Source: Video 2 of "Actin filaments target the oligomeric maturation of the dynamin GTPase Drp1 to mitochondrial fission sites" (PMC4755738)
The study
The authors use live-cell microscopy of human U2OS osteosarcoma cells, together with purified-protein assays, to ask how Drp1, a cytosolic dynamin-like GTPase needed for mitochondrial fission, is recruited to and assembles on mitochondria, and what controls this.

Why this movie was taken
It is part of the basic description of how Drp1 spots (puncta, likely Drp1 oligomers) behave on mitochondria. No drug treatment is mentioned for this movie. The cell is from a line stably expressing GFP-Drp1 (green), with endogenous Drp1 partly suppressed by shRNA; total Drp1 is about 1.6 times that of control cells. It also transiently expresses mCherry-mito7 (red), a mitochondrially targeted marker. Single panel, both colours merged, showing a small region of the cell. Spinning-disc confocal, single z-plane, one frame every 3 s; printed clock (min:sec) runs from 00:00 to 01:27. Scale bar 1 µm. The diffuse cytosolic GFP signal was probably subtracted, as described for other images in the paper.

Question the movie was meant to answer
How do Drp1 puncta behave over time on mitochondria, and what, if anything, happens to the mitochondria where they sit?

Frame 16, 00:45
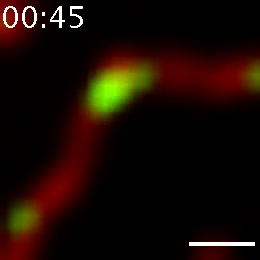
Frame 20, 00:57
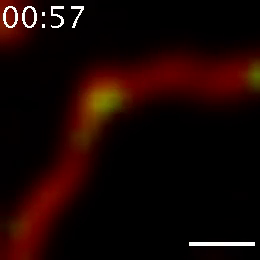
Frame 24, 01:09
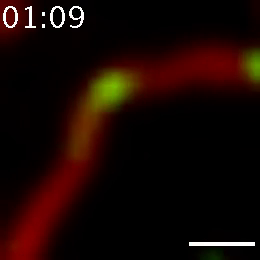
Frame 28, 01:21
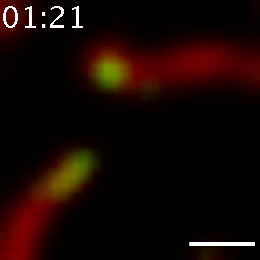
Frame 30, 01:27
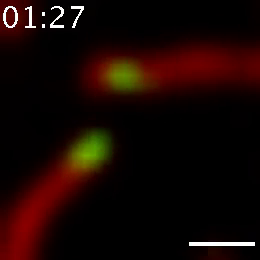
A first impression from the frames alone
Drp1 builds up and condenses into a cap on one new end after division, where the matrix signal appears thinned. Seen: at 01:12 this end has only a dim Drp1 streak with mCherry-mito7 around it. By 01:21 the GFP-Drp1 is much brighter and extends behind the tip, and by 01:24-01:27 it has become a compact cap. The tip looks narrow at 01:18-01:21, with little mCherry-mito7 under the brightest Drp1. The sister end shows no comparable gain. Established: Drp1 favours curved or narrow membrane and can constrict tubes. Inference: Drp1 may be newly assembling on a tapered tip and keeping it narrow, so tip binding could be a separate state after division and not just a remnant. Strong GFP in a merged display can mask weak mCherry.

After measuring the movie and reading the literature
Drp1 regathers on a mitochondrial end after division
In this one division, the fission protein Drp1 grew about five-fold brighter on one of the two new mitochondrial ends within about 12 seconds and gathered into a compact cap, with no measurable thinning of the mitochondrion under it.

The tests that would decide the cause, bleaching the tip and measuring raw, unsubtracted Drp1 in three dimensions, cannot be run on this file. What follows is one division, with one clear repeat in three testable other movies.

When this mitochondrion divides, the upper new end keeps most Drp1 and the lower one a dim streak. Over 15 s the lower end fills: 26, 50, 79, 124, 133, 138 thousand display units, while the sister goes 109, 79, 87, 101, 106, 95. The patch first lengthens, with a second faint patch about 1 um behind the tip, then shrinks into a cap. The main sighting is right.

The thinning is not supported. Matrix brightness near the tip is close to that of the shaft and falls off at the tip alike before and after Drp1 gathers. A tip narrowed to 215 nm should have lost about half its brightness (simulated, blur assumed). One measurement leans the other way: the outermost, blurred slice is a little narrow in frames 27-29 (28-30 px against 31-35). The next slice barely changes, so I do not count it as a taper, but a tiny nipple remains possible.

The gain may be ordinary. On the undivided tube this Drp1 site lost two thirds of its signal in 3 s and largely recovered in 6 s. Against the scatter of that site the five-fold rise is only about two standard deviations, in an event chosen by eye. The two ends together return to the level of the three frames before division, but frames 20-21 were as low as just after it and frames 16-19 higher, so no conserved total is shown. Continued 'maturation', the paper's term for growth by merging, is the simplest reading.

Elsewhere, one new end in Video 7 brightens unevenly and stays below its earlier level. Video 1 is ambiguous. Video 8 fades, and two of the paper's three still examples dim by eye. So regrowth is not general.

Processing is the main rival. If the narrow rolling-ball subtraction was used here, as for other data, a broad patch with a display floor would seem to brighten when it compacts, though most of the rise comes while the patch lengthens. GFP tagging may itself make Drp1 linger on ends.

The paper reports residual, often asymmetric Drp1 on new ends, and Fig. 4E shows one end brightening. A later paper describes Drp1 trapped and rotating at new tips. What remains new is a measured regrowth in very few events.

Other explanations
1. Redistribution of residual Drp1 hidden by background subtraction and a display floor: about 25%. FOR: rolling-ball radius 2 pixels is described for the paper's analysis, use here inferred; in simulation a 0.5 um wide, 1.2 um long patch shows 548 against 1737 when compact, and a 2 um one 154 (floor 40). AGAINST: most of the rise, 26 to 124, comes while the visible patch lengthens; a narrow streak keeps its sum without a floor.
2. Refocusing or rotation of the Drp1 cap into the single plane: about 12%. FOR: rotation at tips has been reported. AGAINST: mCherry does not rise with GFP, although that does not exclude rotation of Drp1 alone.
3. New assembly on a tapered tip that Drp1 keeps narrow: about 3%. FOR: outermost-slice width 28-30 px in frames 27-29. AGAINST: amplitude 20-36 px behind the edge is untapered and alike before and after Drp1 arrives. A matrix marker cannot exclude a very small nipple, or an outer-membrane change without matrix.
4. Inert remnant as the whole account: below 1% unless 1 or 2 holds.

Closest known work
Nearest: PMC4755738 (source, passages and figures opened): same residual, asymmetric Drp1 on new ends and same maturation by merging. What is left as new is only a measured rise on one end after division, 1 event here and 1 clear repeat; Fig. 4E already shows that repeat (Video 7) without comment in the passages read. PMC13364638 (passages opened): mEGFP-DRP1 splits into two tip particles each about half the original brightness, rotating as if trapped by curvature; plots intensity after fission in 3 events (plot not seen, so it could show regrowth); differs in equal sharing. PMC7479153 (passages opened): warns that GFP-Drp1 persistence on both poles is likely a tag effect; no regrowth in passages read. PMC6286342 (passages opened): Drp1 scaffolds stay intact or split after tube fission in vitro; no growth in passages read.

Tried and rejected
Rejected: matrix thinning (amplitude; the slightly narrow outermost slice in frames 27-29 is noted); whole-mitochondrion refocusing; duplicated frames. Rolling-ball alone does not hide a narrow streak, but a wide patch plus a display floor would lose much, so that rival is kept. Withdrawn from my first draft: Video 1 as a clear repeat, and the return to 'the' pre-division total, which depends on the frames chosen. Searches for growth or turnover after division gave no direct description. Not run: tip bleaching, raw GFP, 3D.

